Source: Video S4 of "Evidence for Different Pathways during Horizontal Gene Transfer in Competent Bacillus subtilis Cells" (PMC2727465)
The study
The authors use genetics, biochemistry and fluorescence microscopy to ask how recombination proteins behave when competent B. subtilis cells take up chromosomal, plasmid or viral DNA. DNA enters as single strands through an uptake machinery at a cell pole.

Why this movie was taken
It is one of several time-lapses following RecA, the central strand-exchange protein, in live cells. The cells were grown to competence and given chromosomal DNA (0.1 µg/ml). They express a functional GFP-RecA fusion from a xylose-inducible promoter, with the wild-type recA gene deleted. Bright signal reports GFP-RecA; earlier work described it as polar foci and as elongated structures called threads. The caption says that two cells with a GFP-RecA thread are shown, 15 min after DNA addition, and that the first frame shows membrane staining (FM4-64 in the methods) instead. Single greyscale panel; fluorescence microscopy on an agarose pad; 1 min intervals. No clock or scale bar is given; whether each of the 42 file frames is a separate time point is unsure.

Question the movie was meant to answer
What do the shape, length and position of the GFP-RecA signal do over minutes after DNA is added?

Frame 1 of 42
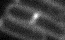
These are rod-shaped *Bacillus subtilis* cells from a culture grown to competence, a state in which a subset of the cells builds a DNA-uptake machine at a pole. From earlier work, that machine binds duplex DNA, one strand is degraded and the other is drawn into the cytosol. RecA then polymerises on the single strand, searches the chromosome for a matching sequence and exchanges strands, so the incoming DNA can replace the resident copy. GFP-RecA is the only RecA here, so its position should show where that recombinase gathers: a focus at the entry pole, or a thread extending into the cell. The movie asks whether threads grow, move or shrink over minutes.

About 15 min after DNA addition, this opening frame shows membrane rather than RecA. FM4-64 outlines several closely packed cells with unstained interiors. Two lie end to end, separated by a stained cross-band that is probably a division septum or two abutting new poles, where doubled membrane binds more dye. Its especially bright side may be extra membrane or uneven septum geometry, and should not be read as a RecA focus. The frame therefore maps the poles and cell boundaries against which threads can be placed, but says nothing yet about RecA or DNA uptake.

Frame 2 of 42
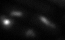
GFP-RecA is gathered into discrete assemblies rather than spread through the cytosol. The change from frame 1 is a switch of channel, so it does not show these structures forming. Placed on the membrane map, the two end-to-end cells each contain a thread. In one, it starts near the shared cross-band and runs along the cell axis, brightest at that end and tapering inward. In the other, a shorter, more even thread lies in the cell body, slightly oblique to the axis. The neighbouring cell instead holds a compact, intense focus near one pole and a fainter, diffuse patch farther along.

The tapering thread would fit RecA loading near an entry pole and extending inward over the chromosome, but one time point cannot show its direction of growth, and the DNA itself is unlabelled. Each thread is probably many RecA molecules on DNA, perhaps bundled. The bright membrane spot at the cross-band has no RecA counterpart, supporting the earlier caution.

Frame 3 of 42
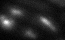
The RecA assemblies are being remodelled rather than sitting as fixed rods. In the thread that starts near the shared cross-band, GFP-RecA is now spread more evenly: the faint inner end has filled in and reaches slightly farther into the cell, and the brightest part has moved a little inward, while the cross-band end has stayed put. This fits RecA adding onto DNA away from an anchored polar end, but sliding, or tilting of the thread into focus, could look similar after one interval.

The shorter thread keeps about the same length but has swung to a different angle and shifted slightly, as a filament not fixed at both ends could. In the neighbouring cell the focus is broader and its peak less dominant, with faint signal on its flanks, yet it still holds over a third of the combined signal of the four assemblies, much as before. Its RecA has therefore mostly spread or slipped out of focus and has not been lost. The raised, grainier background suggests rescaled brightness, so I would not infer that more RecA was recruited overall.

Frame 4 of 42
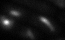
The long GFP-RecA thread bends while keeping its end near the shared cross-band. It was nearly straight a frame ago and now arcs, its inner end swung sideways with little change in length. That suits a flexible assembly held at one end, perhaps following the nucleoid surface or the curved cell wall, though a change in focal plane could add to the apparent curve. The brightest RecA is again nearer the cross-band, so the inward shift I noted earlier was not sustained and gives little support for growth.

The shorter thread looks more compact and has shifted away from the cross-band while the neighbour's focus stays put, so this is not simple field drift. It probably moves freely or with the DNA it binds. The focus is again round and dominant with less flanking signal, while its share of the combined signal is unchanged, as expected of one assembly seen more sharply. Farther along that cell, the diffuse patch has narrowed into a thread-like streak, either RecA reorganising or a structure coming into focus.

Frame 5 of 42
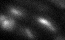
The long GFP-RecA thread has largely straightened again, so its bending is reversible, as expected of a flexible assembly moving with the nucleoid or buckling and relaxing inside the cell. Its inner tip is in nearly the same place, while the RecA-rich end lies slightly closer to the cross-band. The thread shows no sustained inward growth, and its polar end is less strictly fixed than I suggested.

The shorter thread is longer and also broader than a frame ago, and the neighbour's focus has lost its dominance and spread widely, with signal on both flanks, much as in frame 3. Both assemblies soften together although they belong to different cells, and the focus keeps about a third of the combined signal. Lost focus is therefore the likelier reason, rather than the shorter thread unpacking or RecA leaving the focus. The long thread stays distinct, so it may lie at a different depth. Its apparent brightening is probably display rescaling against a dimmer focus, not new RecA recruitment.

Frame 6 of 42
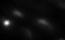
The clearest RecA movement is in the shorter thread, which shifts toward the cross-band by roughly a fifth of its length while the focus in the neighbouring cell barely moves. It had shifted the other way in frame 4, so it probably wanders with the DNA it binds and is not being transported in one direction.

The long thread keeps its cross-band end in place and arcs again, with its inner part faint, but this is not evidence of disassembly: the neighbour's focus has become so compact and intense that it compresses the brightness scale for everything else.

That focus is compact when the long thread arcs, in frames 4 and 6, and broad when the thread is straight, in frames 3 and 5. RecA in separate cells has no obvious reason to change in step, so an alternating focal plane is likelier than RecA cycling between compact and loose states. Some of the apparent bending may therefore be optical.

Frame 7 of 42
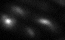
The long GFP-RecA thread keeps its arc, with the RecA-rich part near the cross-band and a fainter tail curving into the cell. The neighbour's focus has broadened again, so arc and compact focus no longer go together. This weakens my frame 6 suggestion that a changing focal plane accounts for the bending: at least part of the curve probably belongs to the thread, perhaps where it follows the nucleoid or cell wall.

The long thread's inner tip lies farther along, but all the RecA structures have shifted in broadly the same direction, so most of this is field drift, not growth. The shorter thread moves somewhat more than the rest and looks more diffuse, from tilting, loosening or slight defocus.

The neighbour's focus keeps a bright core but has an uneven halo, with a lobe on its polar side. Simple defocus would blur it more evenly, so RecA may also extend around the focus, previously masked by its brightness.

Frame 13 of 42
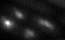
GFP-RecA spreads out along the long thread without extending it. Up to frame 8 the thread was richest near the cross-band; by frames 12 and 13 its RecA is more even, with the brightest stretch nearer mid-thread. Its dense part is then about 40% longer than at frame 8, while its faint ends reach about as far as in frame 5. Its peak dims against the neighbour's focus, but its share of the combined signal of the four assemblies stays near 30%, so RecA has mostly been redistributed within it and not lost, although tilt could contribute. Polar enrichment was therefore not a fixed feature and cannot by itself mark an entry site.

The shorter thread alternates between elongated and compact, swings its angle and ends compact and nearer the neighbouring cell, so its shortening is not yet a trend. In the neighbour, the streak rounds up and then broadens into a patch from frame 10 onward, probably a filament loosening, folding or turning toward the viewer. The patch also gains RecA: its signal rises from about a quarter of the focus's at frame 7 to about half by frame 13, and defocus alone would not change that ratio. The focus stays put, and its flanking signal recurs, supporting RecA around it.

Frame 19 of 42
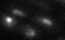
The two GFP-RecA threads change length in opposite directions, so each is probably remodelled within its own cell. The long thread straightens, kinks near its cross-band end by frame 15 and relaxes into a shallow curve. From frame 16 it shortens stepwise, until by frame 19 its dense part spans roughly 70% of its frame 16 length, leaving only faint signal toward the cross-band. Its share of the combined signal stays near 30% throughout, which suits RecA packing into a shorter bundle better than loss, though tilt could do the same. RecA is again richer toward the cross-band at frame 17, so the more even distribution at frame 13 was not permanent.

The shorter thread swings to a shallower angle and lengthens over the same frames, so its earlier compaction was reversible. The neighbour's focus broadens and rounds up again without leaving its site. Its patch stays loose but gains RecA, its signal rising from about 0.4 to 0.65 of the focus's. RecA may be moving between the two sites of that cell, or being recruited to the patch from the cytosol.

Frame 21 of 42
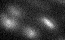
The long GFP-RecA thread stays assembled and has stopped shortening. It bows gently at frame 20, then straightens at a steeper angle by frame 21, its dense part at least as long as at frame 19. Its inner tip has moved farther into the cell, but as the whole thread has pivoted and shifted, this need not be growth.

The shorter thread bends at frame 20, then it and the neighbour's focus spread into broad haze by frame 21. RecA could be leaving its DNA, but abrupt, simultaneous loss in two separate cells is less likely than both slipping out of focus, perhaps because the pad tilted, while the long thread stayed sharp. The shorter thread's haze also holds as large a share of the combined signal as the thread did at frame 20. I would therefore not call this disassembly unless it persists. The long thread's apparent brightening probably follows from dimming of the focus. The patch remains loose and largely in place.

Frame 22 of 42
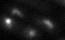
The shorter GFP-RecA thread and the neighbour's focus are still assembled, so their haze at frame 21 was a loss of focus, as suspected, and not RecA leaving DNA. The focus is again compact at its old site, with a small lobe of RecA beside it. Abrupt dispersal and reassembly in two cells at once would be much less likely.

The shorter thread now forms a hook: a longer arm points toward the cross-band and a short arm folds back at the far end. It was also bent at frame 20, so it is probably a flexible bundle following or pushed by the nucleoid, although two filaments meeting at an angle could look the same. The long thread keeps about the same length as at frame 20 and bows slightly; its dimming mostly reflects rescaling to the bright focus.

The neighbour's patch has tightened into a round spot, so its looseness is reversible or partly focal. It keeps its share of RecA as it tightens, at about 0.6 of the focus's signal, so its gain since the first frames does not depend on how loose it looks.

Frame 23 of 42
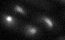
The shorter GFP-RecA thread loses its hook within one interval, becoming a thicker, straighter bundle. Allowing for a field shift shared by the neighbour's focus and patch, the arm pointing toward the cross-band stays roughly in place and only the folded-back short arm disappears. The rest looks slightly brighter relative to the focus, so the arm probably swung into line with the bundle or tilted out of view. RecA leaving that stretch of DNA is possible but less supported, because the thread keeps its share of the combined signal. A flexible bundle pushed by the nucleoid would do this, though two filaments coming together could too.

The long thread bends more steeply, with its inner tip no farther into the cell once the shared shift is allowed for and a faint tail remaining on the cross-band side. This argues against the inward growth left open at frame 21.

The neighbour's patch loosens again around a small core, so its tightening at frame 22 was brief. The focus holds its site, its lobe now a diffuse halo, which may be focal.

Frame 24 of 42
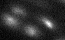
The long GFP-RecA thread straightens again while staying assembled. Its steep bend at frame 23 is gone, and its dense part is at least as long as before, with RecA richest from mid-thread toward the inner end and fainter signal still reaching toward the cross-band. One-interval reversal fits a flexible bundle relaxing or being moved by the nucleoid, though part of the bend may have lain out of plane.

The shorter thread and the neighbour's focus spread into haze together, as at frame 21. They recovered within one interval then, so this is most likely another loss of focus, not RecA leaving DNA. Because the long thread stays sharp both times, it probably lies at a different depth, a simpler explanation than the pad tilting I suggested earlier. Its brightening again mostly reflects the dimmer focus.

The focus's haze is elongated along the cell, where a blurred point should look round. This supports additional RecA around it, either in a loose assembly or diffuse in the cytosol.

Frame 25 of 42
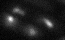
The shorter GFP-RecA thread and the neighbour's focus are sharp again after one interval, so for the second time their haze was lost focus and not RecA leaving DNA. The shorter thread comes back as an elongated, slightly curved bundle. It is thicker and richer in RecA at the end away from the cross-band and tapers toward it. That thick end is where the short arm folded back at frame 22, so the arm may now lie alongside the bundle, although uneven RecA loading or tilt would look similar.

The focus is compact at its old site, yet weak diffuse signal still spreads from it into the cell. Because this remains while the focus is sharp, some RecA probably lies around it, loosely assembled or free in the cytosol.

The long thread keeps its angle and inner tip, with little change in length; its relative dimming follows the focus's recovery. The patch's signal concentrates around a broad core, within its earlier fluctuations.

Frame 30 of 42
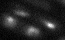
The long thread gathers its GFP-RecA toward the inner end while keeping a faint tail toward the cross-band. From frame 26 its dense part is mostly shorter and its angle shallower, yet the tail keeps the overall reach similar. The thread keeps its signal relative to the shorter thread, so RecA is probably bunching along one bundle and not being lost from the polar part, although a tail tilted out of focus would look alike. The inner tip advances slightly once, at frame 26, then stays about there, so there is no sustained growth.

The shorter thread loses its thick end and becomes slimmer, more even and longer toward the cross-band. A folded arm may have opened out, or the bundle now lies flatter.

At frame 29 the long thread blurs while the neighbour's focus is sharp, and at frame 30 the reverse holds, which supports their lying at different depths. The focus therefore has not dispersed, but it no longer dominates its cell. The neighbour's patch broadens and gains RecA, its total signal rising from about 0.7 of the focus's at frame 25 to equal it by frame 30. Defocus can broaden the patch but would not shift that balance, so RecA is probably moving to the patch or being recruited there.

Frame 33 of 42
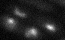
The long GFP-RecA thread has shortened from its polar side. Its inner end has barely moved after allowing for a shared field shift, but the tail toward the cross-band that maintained its reach at frame 30 is no longer distinguishable. The thread blurs through frames 31 and 32 while the neighbour's focus becomes compact, again fitting different depths, so the timing of the loss is hidden. When it sharpens at frame 33 it is a compact bundle with two dense spots. Its share of the combined signal has not fallen, so the tail's RecA was probably drawn into the bundle, though a tail tilted out of focus remains possible.

The shorter thread looks compact and hazy at frame 32, then returns as a curved thread at a steeper angle with about its earlier length, so it has reoriented without lasting shortening. The neighbour's focus had not dispersed, as suspected. Its patch gathers around a core on the side away from the focus, so the broadening at frame 30 was reversible or partly focal, but the patch still holds slightly more signal than the focus, so RecA has not shifted back.

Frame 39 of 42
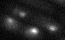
The shorter GFP-RecA thread has drawn in from a curved filament to a spot at its cross-band side, leaving only faint signal where the rest lay. It was already somewhat short at frame 34, blurred together with the neighbour's focus at frame 35, then lay as an oblique thread weighted toward that end. It keeps most of its share of the combined signal, so RecA is probably packing along the DNA more than leaving it, but with earlier compaction reversible, tilt remains possible.

The long thread's dense part lies deeper in its cell by frame 39, more than shared drift explains, and is slightly shorter. Faint signal reappears on its polar side by frame 38, so the tail I called lost at frame 33 was at least partly hidden. RecA is probably shifting within the bundle, without net growth.

The neighbour's patch fluctuates, then tightens into the brightest assembly. From frame 34 it holds about 1.4 times the focus's signal, up from about 1.1 at frame 33. The old focus keeps only a weak core in elongated haze; some of that look may be focal, but this change in balance is not, so RecA has probably shifted from the polar focus toward the patch, or has been recruited only there.

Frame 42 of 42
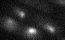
Both GFP-RecA threads are still assembled at the end of the movie, though more compact than at the start. The shorter thread shows a bent tail at frame 40, contracts to a spot with a faint tail at frame 41, and is slightly elongated at frame 42. Its dense part stays drawn in, at little more than half its length at frame 33, while its share of the combined signal holds, so RecA is probably packed there and not lost; a tilted thread could look similar. The long thread blurs at frame 40, then sharpens into a straight, oblique bundle with faint RecA toward the cross-band. It re-extends a little, but its dense part remains about a third shorter than at frames 13 to 16.

The neighbour's focus regains a bright core at frame 40, exactly when its patch and the long thread blur, then loses it as they sharpen. Different depths explain this swing better than RecA loosening and regathering. The balance between the two sites does not swing back: the patch still holds roughly 1.3 to 1.5 times the focus's signal.

Overall, RecA forms persistent, flexible assemblies that bend, reorient and redistribute, without sustained growth. Whether they are searching the chromosome cannot be judged without labelled DNA.

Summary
In competent *B. subtilis*, RecA loads onto incoming single-stranded DNA, searches for homology and exchanges strands. About 15 min after DNA addition (frame 2), GFP-RecA already forms a thread in each of two end-to-end cells, and a focus plus a looser patch in their neighbour. At one frame per minute, frames 2–42 span about 40 min, though this timing is uncertain.

In the first few minutes the long thread reaches from near the shared cross-band into its cell, repeatedly bending and straightening. Its RecA spreads out evenly by frames 12–16; the dense part then shortens, mainly from the cross-band side, and stays about a third shorter to the end. The other thread swings, folds into a hook (frame 22), straightens and ends compact. The neighbour's focus keeps its site while its patch loosens and tightens. Beneath these fluctuations RecA shifts steadily in that cell: the patch's signal rises from about 0.3 of the focus's to about 1.4 times it. All these assemblies persist, but changing focal depth accounts for many brief blurs.

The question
Partly answered. GFP-RecA threads are persistent but mobile: they bend and straighten (frames 3–5), fold (22–23), pivot and change apparent length within single intervals. Neither shows sustained growth; in the study's companion movies one thread does lengthen (S2) and another separates into two pieces (S1), so this is not general. The long thread's dense part shortens on balance (compare frames 5, 16, 25 and 42), and its cross-band end recedes from the pole, leaving at most a faint tail. Its signal relative to the other thread does not fall, so RecA probably packs more than it leaves. The shorter thread varies without a clear trend until it compacts late (frames 39–42). Focus loss (frames 5, 21 and 24) and tilt limit length measurements. Thread formation is not shown. Earlier counts found GFP-RecA threads in 7% of competence-grown cells with chromosomal DNA and 0.5% without [PMC2216020], but this movie, without labelled DNA, cannot show that the changes seen here depend on DNA or reflect homology search.

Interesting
First, the long thread loses its polar connection while its inner part persists and keeps its signal. RecA might be drawn inward when the entry site releases it after uptake. Confidence is low to moderate, because a tilted tail could look similar. Three-dimensional imaging with labelled uptake machinery and labelled DNA would test it.

Second, the assemblies outlast many rounds of bending, apparently for tens of minutes. In *E. coli*, repair of a break between separated sister loci takes about 15 min [PMC8443446]. These could be slow or failed searches, or RecA bundles not engaged in exchange; storage structures of RecA are reported in *E. coli* [PMC6363387]. Persistence is fairly certain, its meaning is not. Photobleaching recovery would measure turnover, and no-DNA, non-homologous DNA and ATPase-mutant controls would test function.

Third, one cell's RecA shifts from a site-stable polar focus to a separate patch. The shift in balance is clear, because blur alone would not change it; whether molecules travel between the sites, or new ones join only the patch, is not shown. RecA following incoming DNA away from the pole would fit, as would loading on chromosomal damage. Photoconverting RecA in the focus, with labelled incoming DNA, a polar uptake protein and a repair marker, could distinguish them.

